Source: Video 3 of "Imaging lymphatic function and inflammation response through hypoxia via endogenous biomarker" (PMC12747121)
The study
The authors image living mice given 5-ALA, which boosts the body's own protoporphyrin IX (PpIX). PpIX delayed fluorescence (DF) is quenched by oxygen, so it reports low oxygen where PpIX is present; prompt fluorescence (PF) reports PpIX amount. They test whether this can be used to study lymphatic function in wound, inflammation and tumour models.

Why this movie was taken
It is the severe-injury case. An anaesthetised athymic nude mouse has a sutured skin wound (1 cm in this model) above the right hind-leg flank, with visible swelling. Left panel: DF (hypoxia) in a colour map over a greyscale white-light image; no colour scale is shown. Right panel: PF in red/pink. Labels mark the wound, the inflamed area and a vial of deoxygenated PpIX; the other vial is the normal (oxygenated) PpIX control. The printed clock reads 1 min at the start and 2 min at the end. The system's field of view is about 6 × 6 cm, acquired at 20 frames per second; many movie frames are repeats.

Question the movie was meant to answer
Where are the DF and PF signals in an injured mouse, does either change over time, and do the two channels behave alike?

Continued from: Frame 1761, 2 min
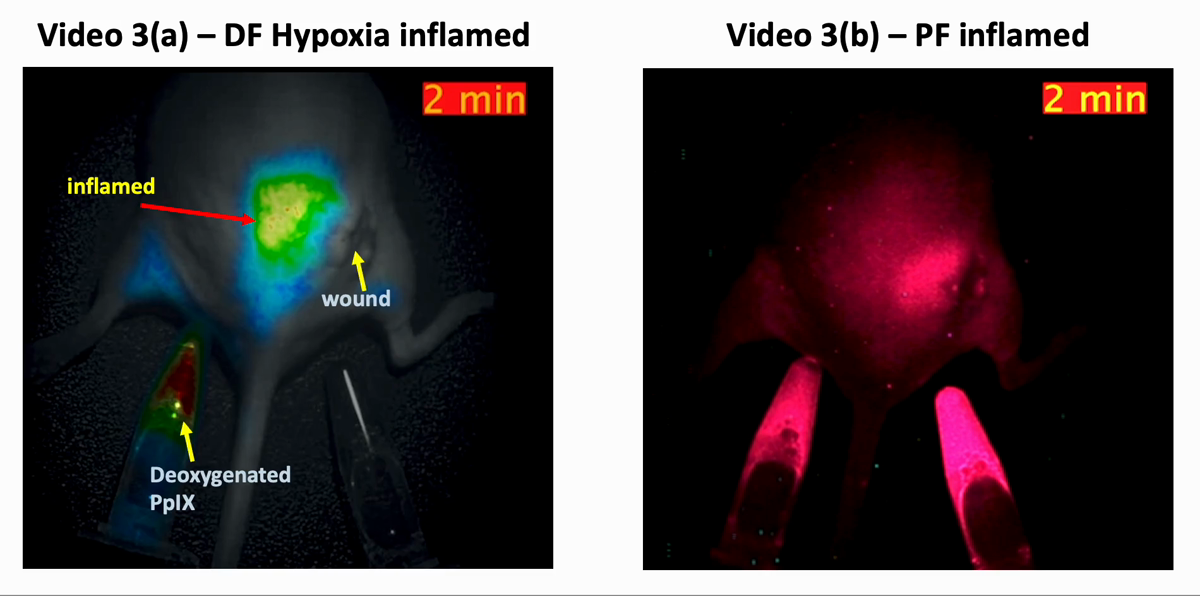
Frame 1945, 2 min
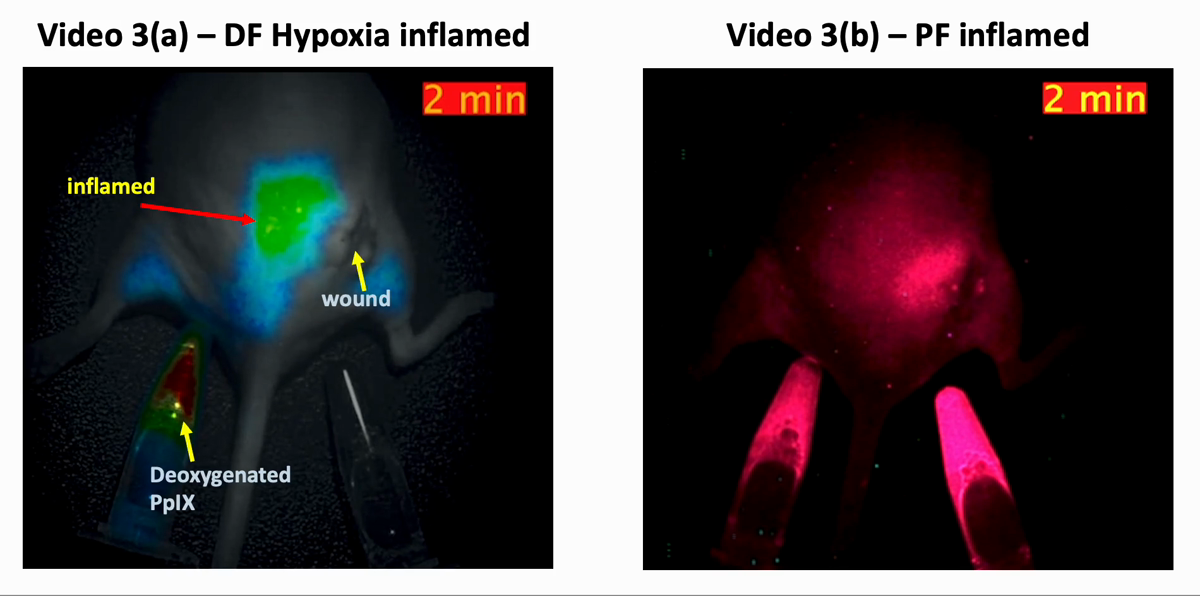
The inflamed tissue regains some oxygen while the wound-side thigh becomes more hypoxic, so the deficit spreads rather than simply easing. Core DF beside the wound holds with only slight thinning while the wound-side thigh dims still further; the core then drops in two steps until a few small hot spots remain. As it falls, the wound-side thigh strengthens from a trace to clear signal and the bridge at the tail base reappears. The opposite thigh persists, and the extension still reaches the tail base.

These opposite changes rule out a uniform change in excitation or detection, and the steady PF pattern argues against PpIX loss from the core or buildup in the thigh. Blood shifting between neighbouring vascular beds, probably through changing vessel tone, would explain them. Oxygen-poor lymph leaving the core could too, but no front connects it to the thigh and thigh PF does not visibly rise.

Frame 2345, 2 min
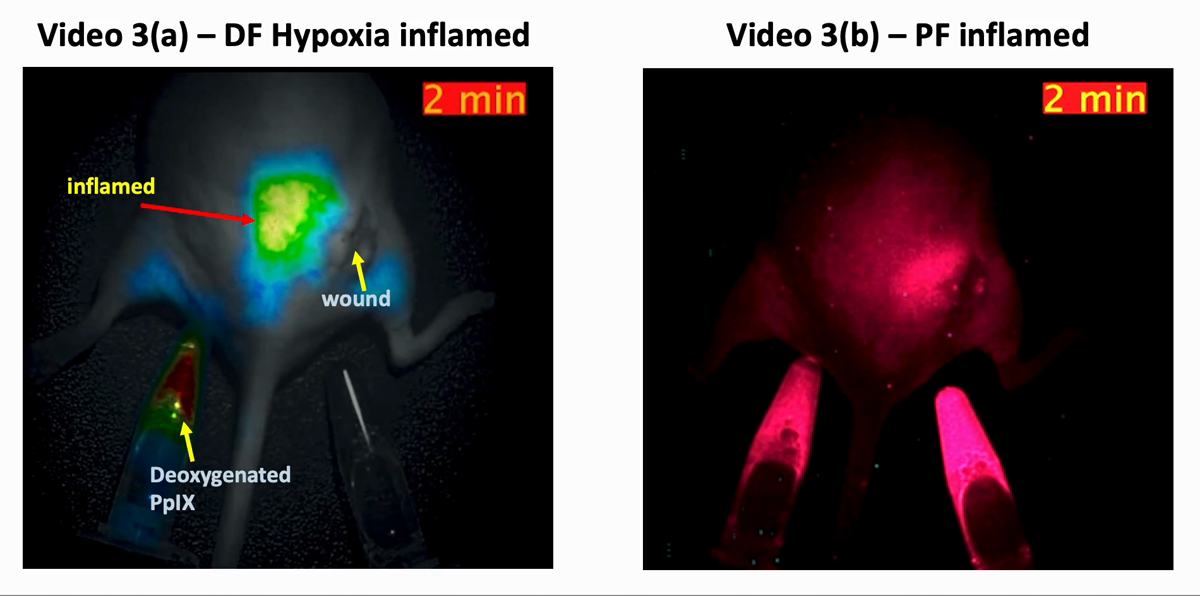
The inflamed tissue becomes strongly hypoxic again, reversing the easing in my last note. Weak DF first spreads sideways at the tail base toward the opposite thigh, while the core beside the wound still has only small hot spots. These then enlarge and merge into a broad peak. As the core nears its maximum, the extension narrows and the bridge fades. PF keeps its peak closer to the wound and the deoxygenated vial stays strong, so oxygen again changes more than PpIX amount.

The periphery-first order repeats an earlier swing and could reflect oxygen-poor fluid spreading outward, but the bridge appears without a traceable front. Perfusion probably falls first in the skin at the tail base, then in the swollen core, with the skin reoxygenating sooner. The wound-side thigh dims only modestly and is clear again at the end with the core high, so the simple exchange of blood between core and thigh that I proposed now looks less likely.

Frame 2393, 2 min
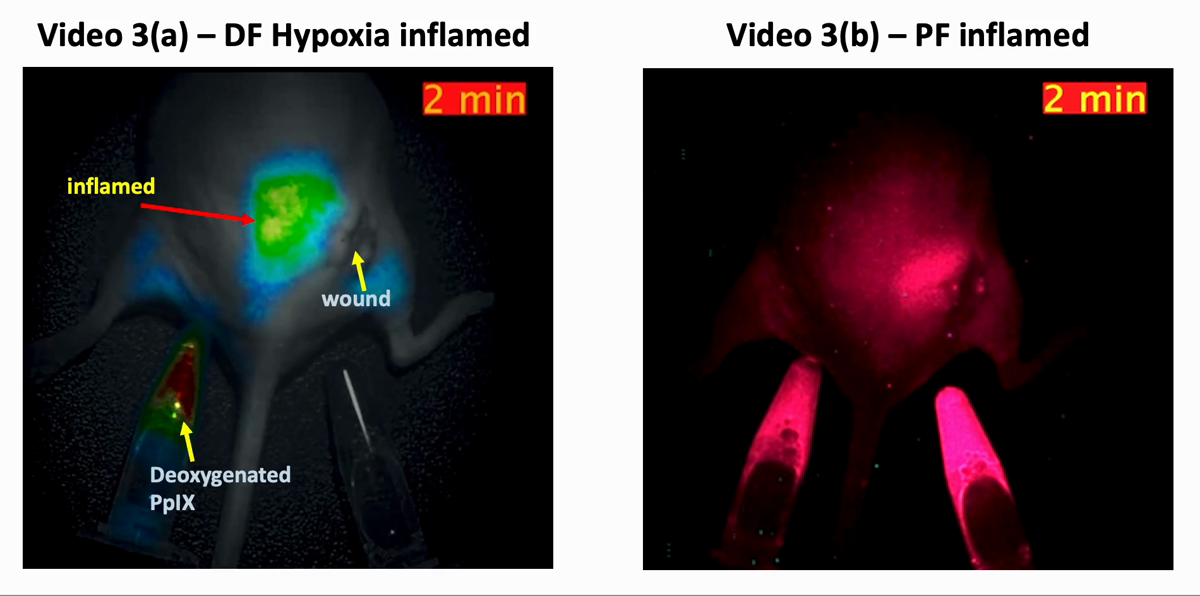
The inflamed tissue begins to reoxygenate again after a hold at its hypoxic peak. Core DF beside the wound stays broad for most of the interval, then falls quickly to a smaller, patchier hot zone. The tailward extension shrinks and the weak bridge at its base nearly disappears in the same step, while both thighs largely keep their signal. PF still peaks closer to the wound with no matching fall and the deoxygenated vial stays strong, so PpIX loss or dimmer excitation is unlikely.

Perfusion probably improves in the core and the tail-base skin together, but much less in the thighs, so a purely body-wide change in breathing or circulation fits poorly. The patchy loss within the core could reflect small vessels reopening unevenly, though none are resolved. As the core falls, the extension retreats instead of advancing, so this step gives no support for a bolus of hypoxic lymph leaving tailward.

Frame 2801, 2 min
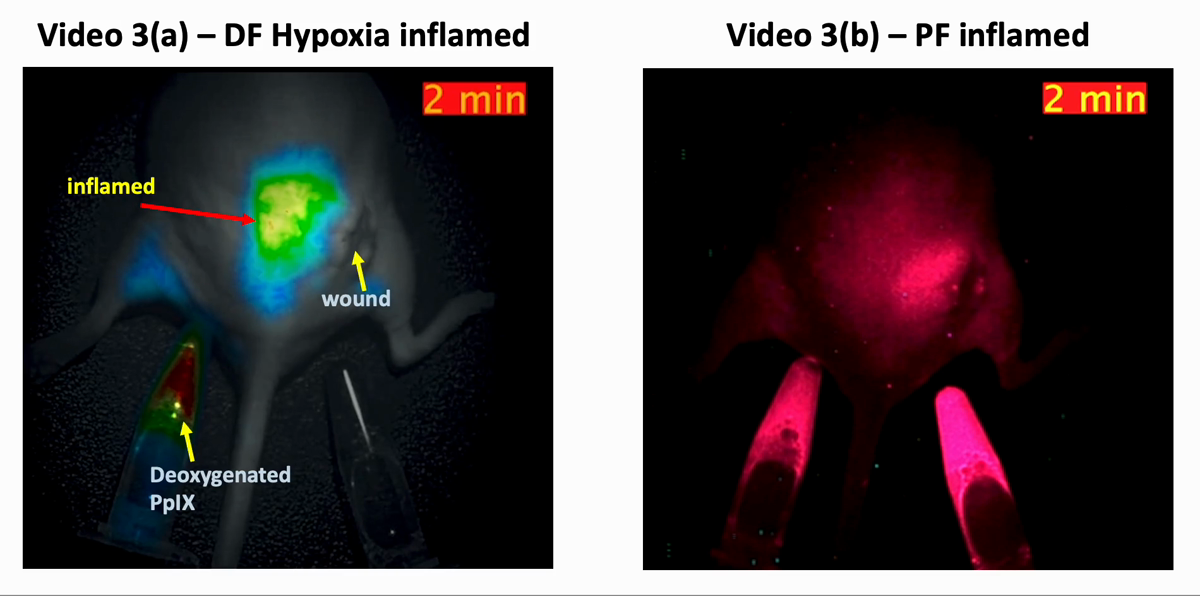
The inflamed tissue completes its reoxygenation and then swings back to a stronger oxygen deficit than at the start, while the wound-side thigh recovers and largely stays recovered. Core DF beside the wound falls first, almost losing its hot region, and the tailward extension retracts. The wound-side thigh is still clear as the core falls, then loses its DF near the core's low point. Hot spots next reappear in the core and merge into a broad peak while the extension regrows; the opposite thigh keeps its signal throughout. PF keeps its pattern and the deoxygenated vial stays strong, so oxygen remains the main variable.

Perfusion probably improved in the core, then later in the wound-side thigh, before falling again only in the core and extension. These separate time courses favour local vessel tone over a single body-wide cause. Extension and core refill together, so fading perfusion across both explains this at least as well as lymph moving tailward; no travelling front is visible.

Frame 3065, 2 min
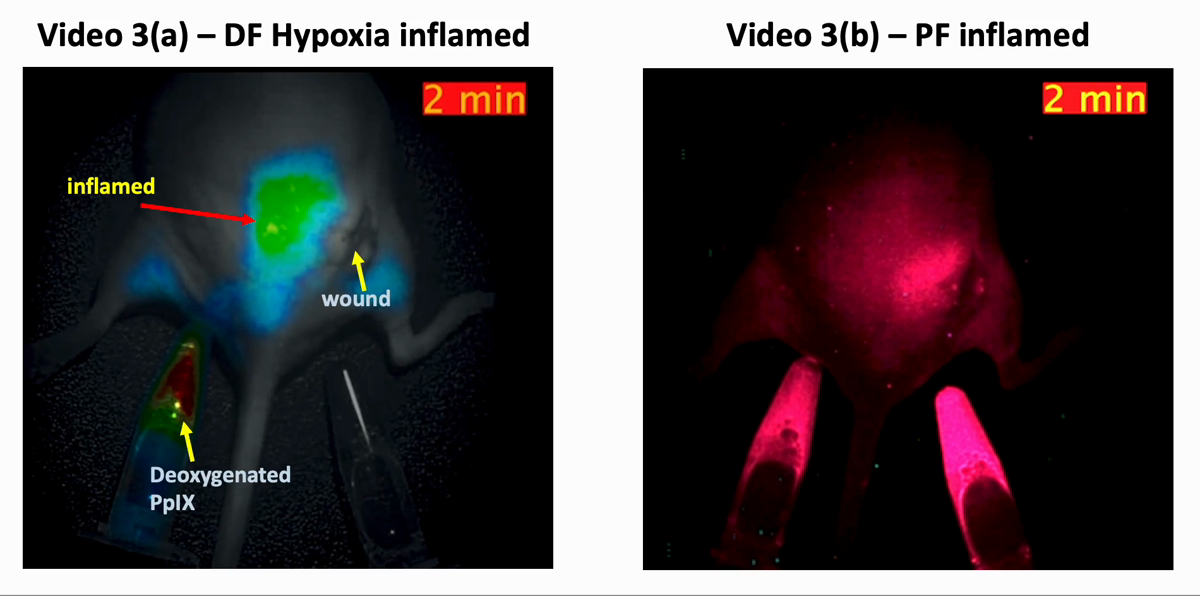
The low-oxygen zone spreads outward while its core reoxygenates. DF first lengthens along the tailward extension and returns in the wound-side thigh, while the core beside the wound briefly strengthens. The core then loses its hot region stepwise, becoming patchy and ending with only a small remnant. Meanwhile, weak DF bridges the tail base toward the opposite thigh, and the wound-side thigh reaches its clearest signal of the interval. The wound-side thigh's recovery in my last note was therefore brief.

PF keeps its peak near the wound and the deoxygenated vial stays strong, so oxygen again changes more than PpIX amount. Core and periphery moving oppositely has now recurred, which fits blood shifting between neighbouring vascular beds, probably through vessel tone. It also suits hypoxic fluid or lymph draining outward better than the previous swing did. However, the thigh and extension gain before the core falls, and no front links them, so drainage from the core remains unproven.

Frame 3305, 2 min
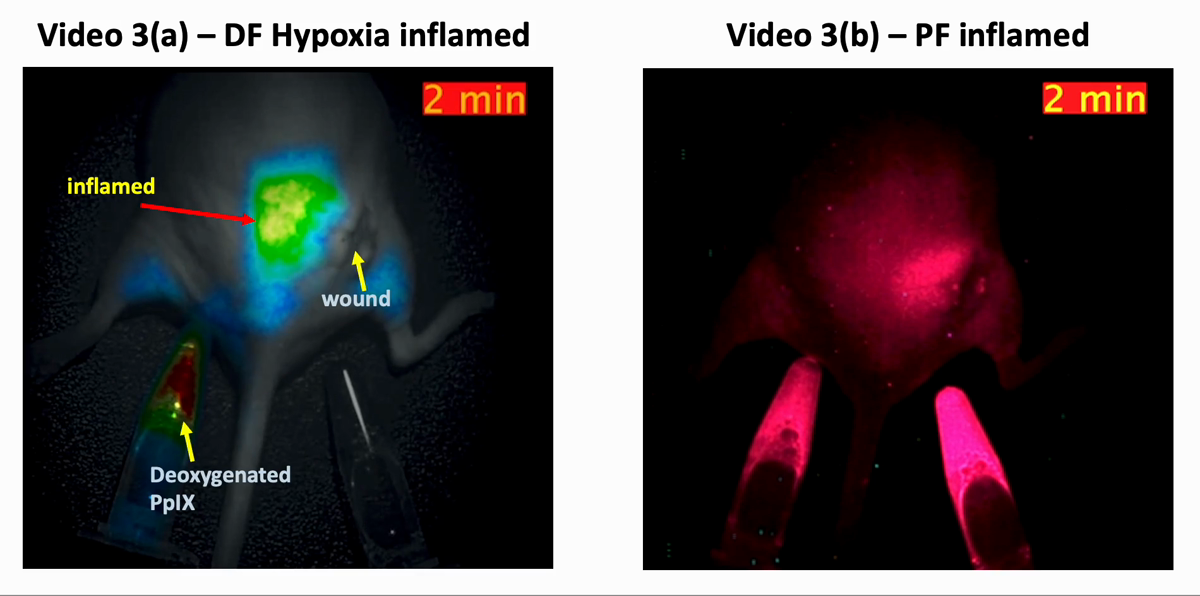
The inflamed core becomes hypoxic again while most of its surroundings stay hypoxic, so the low-oxygen zone ends broad rather than moving back inward. Core DF beside the wound barely changes at first, with the small remnant hot spot persisting. A patchy hot region then appears quickly around it and, after a pause, merges into a broad peak. Meanwhile the wound-side thigh ends brighter than it began, the tailward extension dips slightly and recovers, and the weak bridge at the tail base remains. Only the opposite thigh dims, falling and then partly returning. PF still peaks nearer the wound and the deoxygenated vial stays strong, so oxygen again changes more than PpIX amount.

Regrowth around a surviving focus suggests that the same small pockets lose oxygen first, probably where swelling leaves cells farthest from perfused vessels. A fall in local perfusion would then let the pockets join. Core and wound-side thigh gaining together makes a simple exchange of blood between them unlikely in this phase; a regional fall in perfusion on the injured side fits better. Outward lymph drainage is not shown either, because the core gains without any loss or advance along the extension.

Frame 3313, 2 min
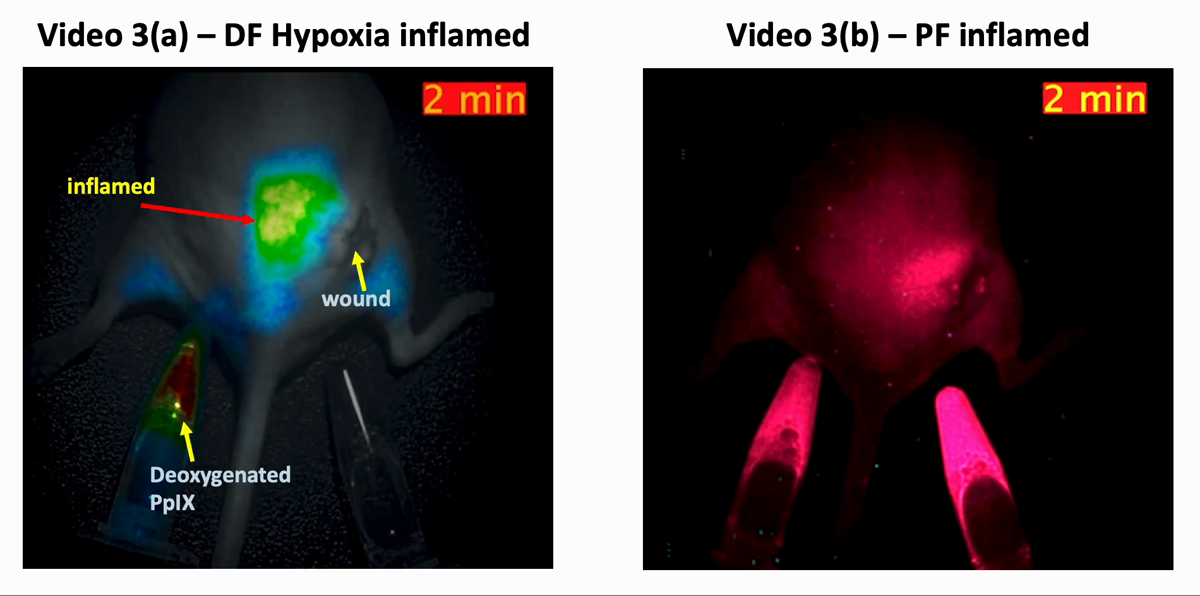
The inflamed tissue shows no visible change in oxygenation: DF in the core beside the wound keeps the same broad hot region, and the tailward extension, tail-base bridge and both thighs keep their signals. PF still peaks closer to the wound, so the two channels still disagree. With many repeated frames, this stillness probably reflects a held image and does not show that oxygen supply and consumption have balanced.

The core, bridge and wound-side thigh are hypoxic together here, with the opposite thigh weaker, which agrees with a regional drop in perfusion whose depth is set by local vessel tone. Nothing advances along the extension, so lymph transport gains no support. The deficit has repeatedly eased and returned, and it remains unresolved.

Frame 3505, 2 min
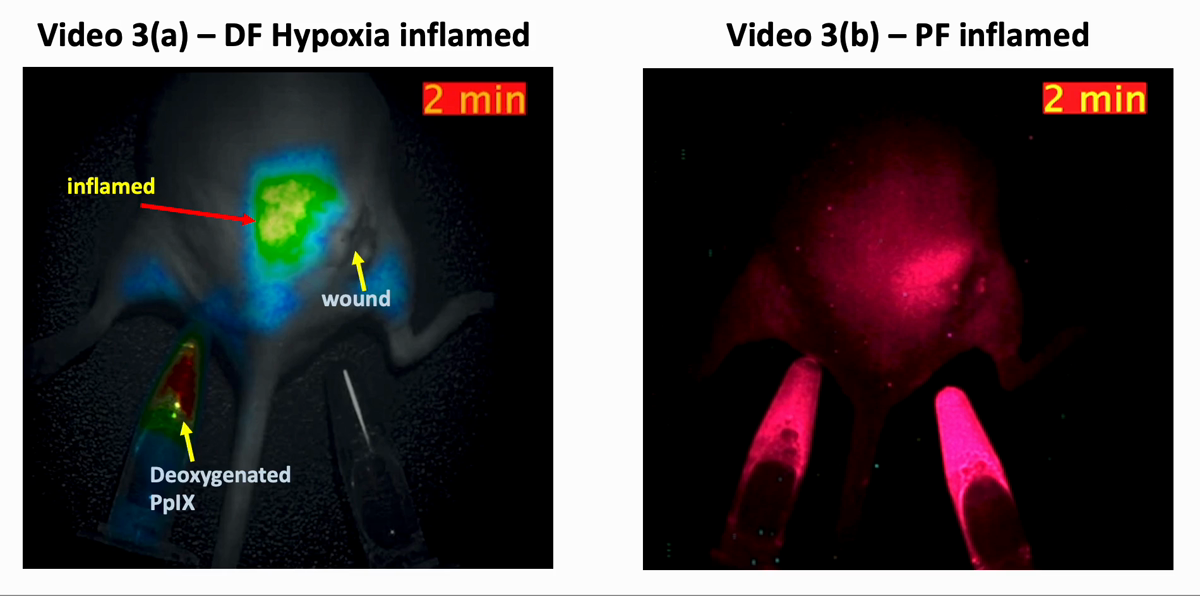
The inflamed tissue shows no visible change in oxygenation. DF keeps the same broad hot region in the core beside the wound, and the tailward extension, tail-base bridge and both thighs keep their outlines. PF shows only slight flicker around its peak nearer the wound. As before, this probably reflects a held image, so it says nothing about whether the deficit has stabilised or whether lymph is moving.

The still view does clarify one limit of the method. The wound bed is dim in PF as well as nearly free of DF, so its lack of DF cannot be read as good oxygenation. Damaged cells there may make little PpIX, or blood and scab may absorb the light. The bright PF tissue just beside the wound is different: it holds ample PpIX yet gives weaker DF than the core, so it is probably better oxygenated.

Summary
Skin cells turn 5-ALA into PpIX, and oxygen normally quenches its delayed emission, so DF marks PpIX-bearing tissue short of oxygen. Swollen, leukocyte-rich tissue probably receives less oxygen and uses more. At 1 min, the inflamed tissue on the midline side of the wound already gives the strongest DF in the mouse, with a weaker tailward extension, a faint bridge across the tail base and signal at both thighs.

The core then swings rhythmically between broad peaks and small remnants. It peaks six times at nearly even spacing, about every seven to eight new DF images, and is high again when the movie freezes. Three cycles fit inside one clock minute, so each lasts at most about 20 s. The extension, bridge and wound-side thigh wax and wane more slowly, about once per two core cycles; the wound-side thigh fades almost completely once and returns. PF keeps much the same pattern, so shifting oxygen supply is the likeliest cause, probably through local vessel tone with a possible breathing or anaesthetic contribution. The deficit eases repeatedly but remains at the end.

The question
The movie answers this largely. Location is clear: DF peaks in inflamed tissue on the midline side of the wound, whereas PF covers the rump and peaks between that core and the wound. DF changes reversibly and regularly in the core, and less regularly around it. The channels do not behave alike: PF beside the wound differs by less than 1% between times when the core is at its highest and lowest, and its small flicker is shared by the PpIX vial, so it is an imaging effect. Absolute oxygen cannot be read without a scale, and a fade to nothing means only that DF fell below the display cutoff. The authors report draining nodes here, and the thigh and tail-base signals lie near the popliteal and sciatic nodes (route in PMC5935665), but no travelling front shows lymph moving.

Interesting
1. The core's steady rhythm is the strongest event. Vasomotion is one candidate (skin blood-flow periods of about 7-50 s for vessel-muscle and nerve activity, PMC12894106), lymphatic pumping another (about nine contractions a minute in leg lymphatics of lean mice, PMC3979858). Breathing under isoflurane is faster, about 75-97 a minute (PMC4858227), but could look slow if images are sparse or playback is slowed. I am confident of the rhythm and unsure of its cause; the deoxygenated vial, including its weaker zones, does not follow it, so it is not excitation. Time-stamped images with breathing records, laser speckle and ICG would decide.

2. The core and wound-side thigh do not keep step: sometimes they move oppositely, sometimes together. Blood shifting between vascular beds, or hypoxic fluid reaching the popliteal region, could do this. The brightest PF tissue beside the wound also gives less DF than the core, perhaps because vessels are dilated at the wound edge or PpIX lies at another depth. Oxygen probes, DF lifetimes and sections stained for pimonidazole and CD31 would help.

3. The opposite thigh and tail base, away from the wound, also give DF. The paper's uninjured anaesthetised mouse (Video 2) shows DF at the tail base and in patches on the flank too, so part of this signal does not need injury; anaesthesia, cooling or posture could lower perfusion there. Warming, repositioning and changed inspired oxygen would test it, and ICG lymphography could test whether the extension follows lymphatics.

